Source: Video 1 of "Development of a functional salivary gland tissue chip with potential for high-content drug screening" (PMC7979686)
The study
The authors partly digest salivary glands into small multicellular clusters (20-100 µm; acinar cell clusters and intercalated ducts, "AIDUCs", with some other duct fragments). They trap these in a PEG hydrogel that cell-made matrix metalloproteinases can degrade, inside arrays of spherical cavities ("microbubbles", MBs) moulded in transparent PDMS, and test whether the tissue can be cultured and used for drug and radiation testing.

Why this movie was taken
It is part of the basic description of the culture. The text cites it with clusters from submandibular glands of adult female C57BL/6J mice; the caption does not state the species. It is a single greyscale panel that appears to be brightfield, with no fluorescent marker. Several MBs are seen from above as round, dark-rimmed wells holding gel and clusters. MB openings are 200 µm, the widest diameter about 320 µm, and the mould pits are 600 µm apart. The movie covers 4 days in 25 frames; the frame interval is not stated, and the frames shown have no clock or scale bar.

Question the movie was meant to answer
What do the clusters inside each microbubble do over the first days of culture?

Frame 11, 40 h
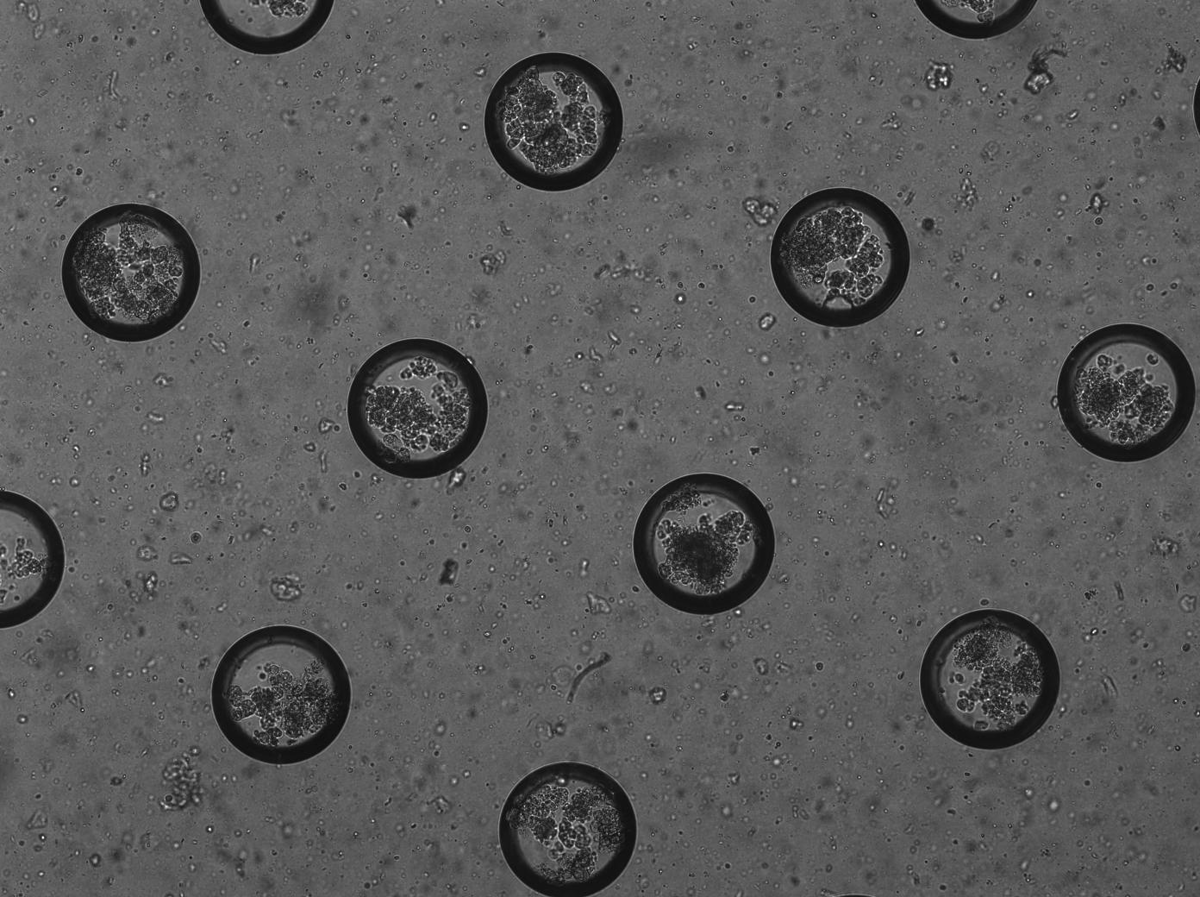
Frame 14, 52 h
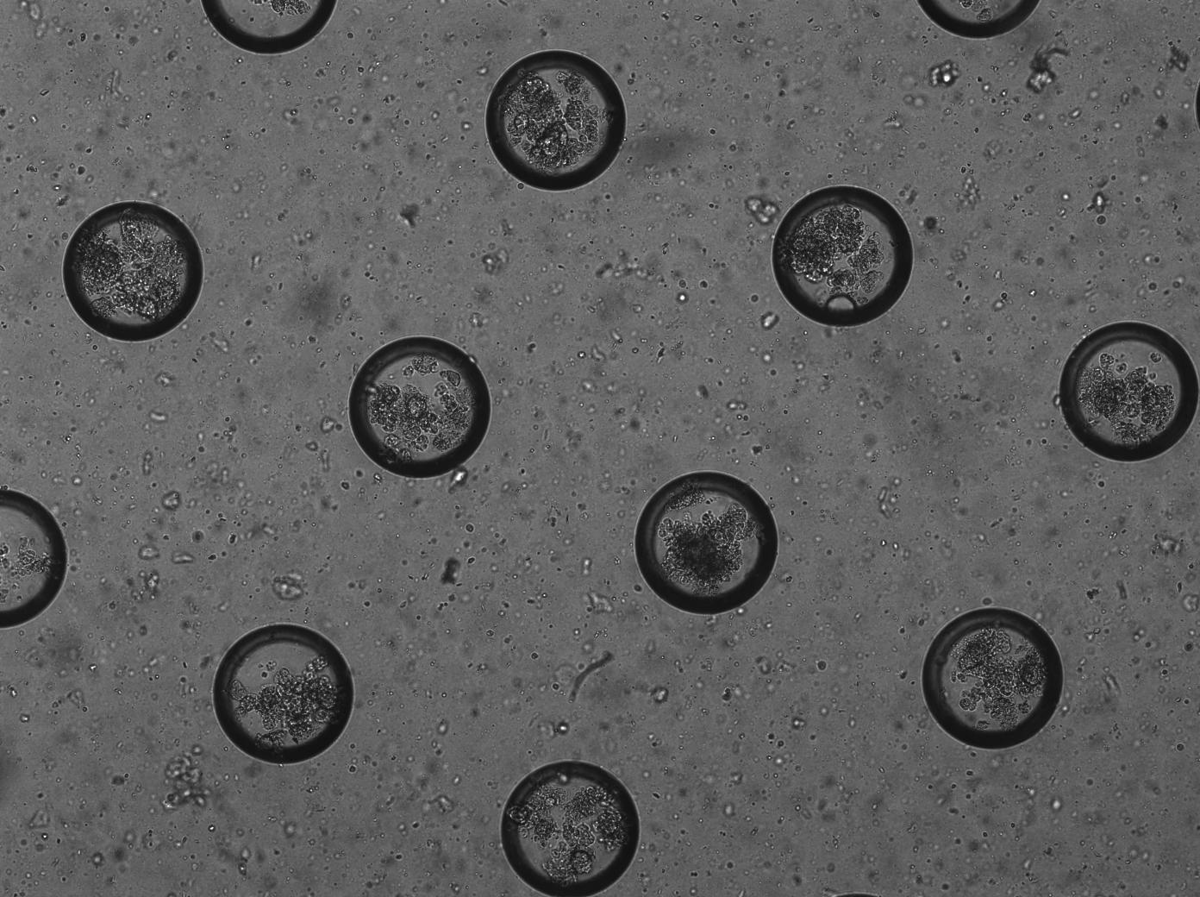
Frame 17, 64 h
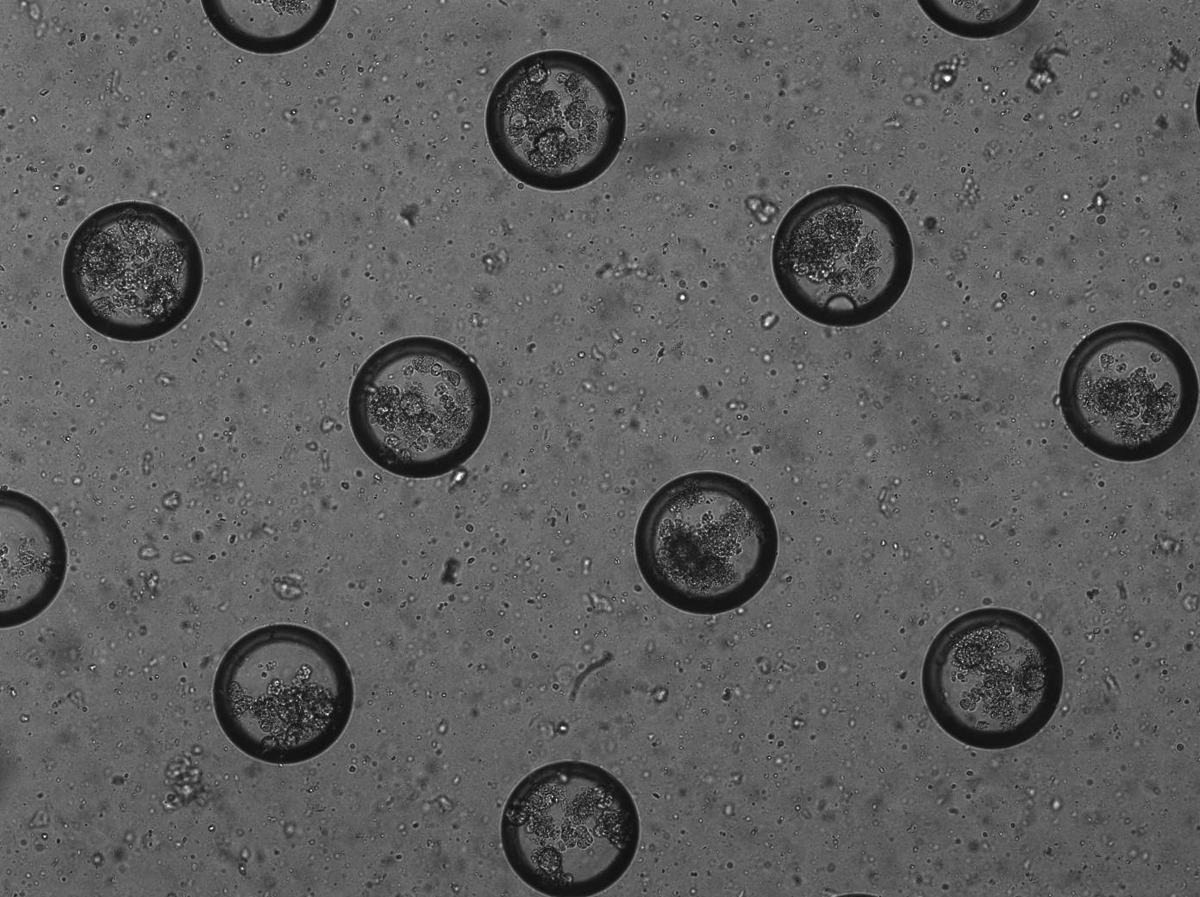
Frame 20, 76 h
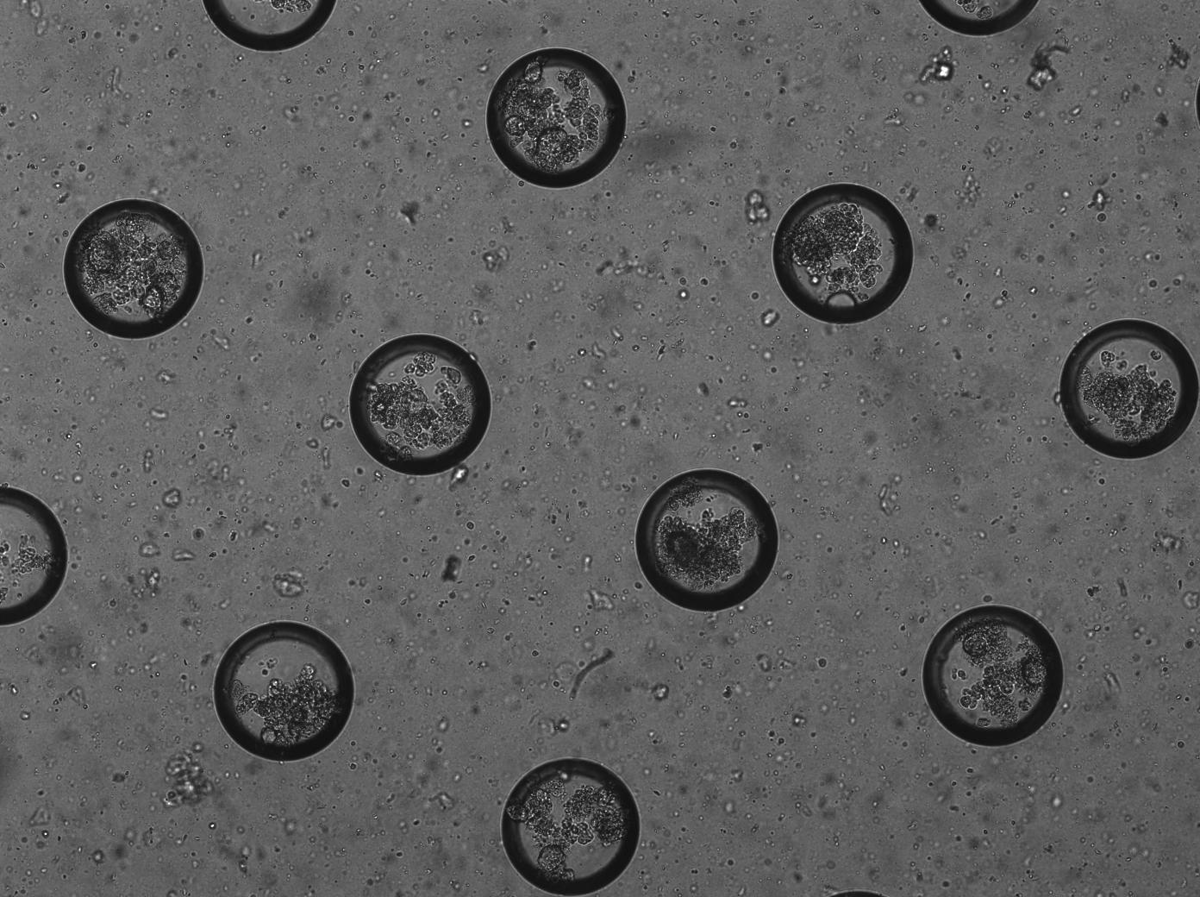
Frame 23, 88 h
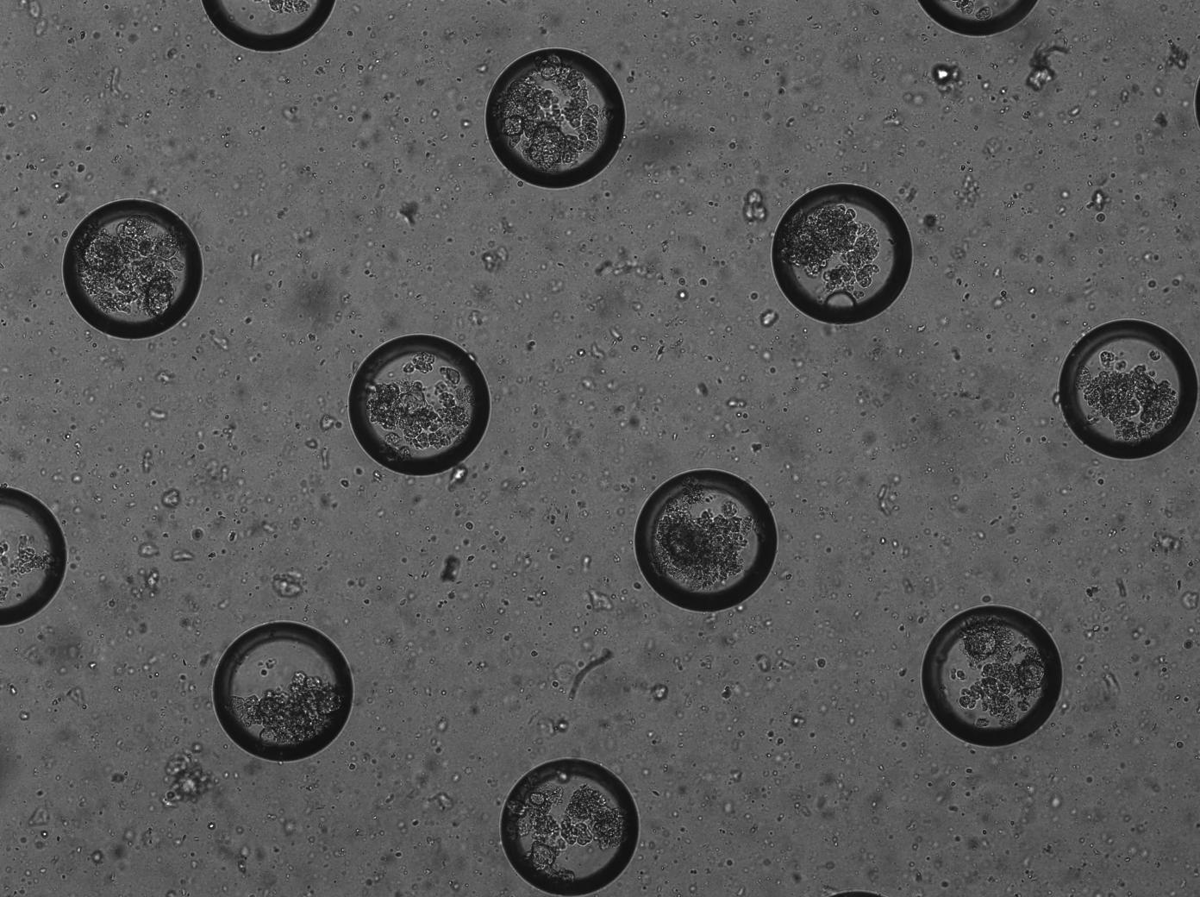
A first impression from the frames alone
A ring grows inside a cluster, then loses its round outline within one or two frames. Seen: a ring is distinct by 48-52 h (about 30-35 µm in the notes), reaches about 45 µm at 68 h, then becomes angular by 72-76 h while rings in other cavities stay sharp. Inference: slow growth with quicker loss fits a fluid-filled cyst that leaks or ruptures. Epithelial cysts in other systems are known to swell by ion-driven fluid secretion and then deflate. If so, the tissue would retain sealed junctions and vectorial transport after digestion, a functional readout visible without labels. Rolling, squeezing by neighbours or leaving focus are alternatives.

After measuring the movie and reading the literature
A growing tissue ball blurs but stays large
One round body inside a clump of salivary gland tissue slowly enlarges, its dark outline fades for several hours, and it is later outlined again at a slightly larger size, so the movie does not show a cyst that bursts and stays collapsed.

What would decide the question, a focal stack with a fluid tracer, does not exist for this movie. Nothing below shows whether the ring is hollow.

Salivary clusters in this chip round up into tissue balls over the first week. The first reader singled out one ring that grew slowly, lost its outline quickly, and might be a leaking cyst.

Growth is real in this body. A closed dark contour widens from 39 µm at 48 h to 47 µm at 68 h, and the trend over 48-96 h (Spearman 0.95) exceeds all 18 control sites, none of which reached 0.9. It does not follow focus. It is not universal: 2 of 5 traced bodies beat every control site, one was uncertain, one lay within the control range, and one showed no trend.

The loss of outline is real as a loss of edge contrast, in one body. Contrast falls from 0.149 at 68 h to about 0.110 at 76-80 h, near the 90th percentile of 234 control traces, and returns to 0.149 at 92 h. In clearly outlined frames the body measures 47 µm before and 53 µm after, in the same place, although its later shape is pointed. That contradicts a rupture with lasting collapse. It does not exclude a short leak between 72 and 92 h, because sizes in the faint frames are unreliable.

Focus contributes: contrast correlates with background sharpness (0.64), and the ring first appears with a change in image texture. It is not enough, since two other bodies kept their contrast at 76 h while this one faded. The claim that other rings stay sharp is partly wrong: the bottom-cavity body turns ragged and rounder again.

The inside of the ring is granular, unlike nearby gel or a clear vesicle elsewhere in the field. This favours a mainly cellular ball but could also arise from cells above or below a lumen. My preferred reading, at about 60%, is a growing sphere whose edge shifts depth or is reshaped. The cause is inferred.

The source paper reports the rounding and cites this movie; Fig. 1g-h shows similar bodies. Day-7 sections are mostly cellular with small lumens, and day-14 sections often show larger ones. It follows no single body. The nearest paper for the proposed mechanism, PMC7903752, describes inflation and sudden collapse to about initial size, which is not seen here. What is left as new is a small growth measurement, so I score it low.

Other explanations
1. Cyst that leaks briefly and reseals, 22%. For: outline lost between clear frames at 72 and 92 h, then larger; small dip at 76 h; lumens with ZO-1 exist at days 7-14 and other epithelial organoids do this. Against: the dip is inside tracing error; contrast began to fall at 72 h with size unchanged; granular interior.
2. Rupture with lasting collapse, as first proposed, 3%. Against: 53 µm at 92 h against 47 at 68 h, both clearly outlined.
3. Whole-field focus artefact, 7%. For: contrast-focus correlation 0.64. Against: two other bodies kept contrast at 76 h; faint at 80 h in a sharp frame.
4. A second body replaces or overlaps the first, 8%. For: 4 h gaps; internal pattern correlation only 0.49-0.78 between frames. Against: same centre, rising size.

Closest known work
Nearest for the biology: PMC7979686 (source, opened). Same rounding into spheres; differs in not tracking or sizing a single body.
Nearest for the proposed mechanism: PMC7903752 (opened). Pancreas and bile-duct-tumour organoids inflate, suddenly collapse to about initial size and expand again; here no collapse is seen.
PMC8397473 (opened): adult mouse submandibular organoids enlarge lumens with VIP and retinoic acid; no collapse in the passages searched.
PMC12807866 and PMC12238380 (search openings only): lumen pressure, permeability and fusion in other epithelia.
LEFT AS NEW: only a measured growth curve for one or two bodies; no new mechanism.

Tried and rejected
Free circle search: locked onto inner granules, overlapped nulls. First crop missed part of the cavity. Bottom-body diameters: trace jumps to the cavity rim at 48-52 and 68 h, so not used as collapse. Left-cavity body: contrast falls to 0.055-0.069 at 84-88 h and size jumps to 59 µm at 92 h, so not counted as growth or as a second fade. The first, small null (highest 0.102) was too lenient; the 234-trace null replaced it and showed that 76-88 h sizes are less certain. A patch labelled gel in the bottom cavity lay on tissue and was dropped. Calcium movies cannot test growth.

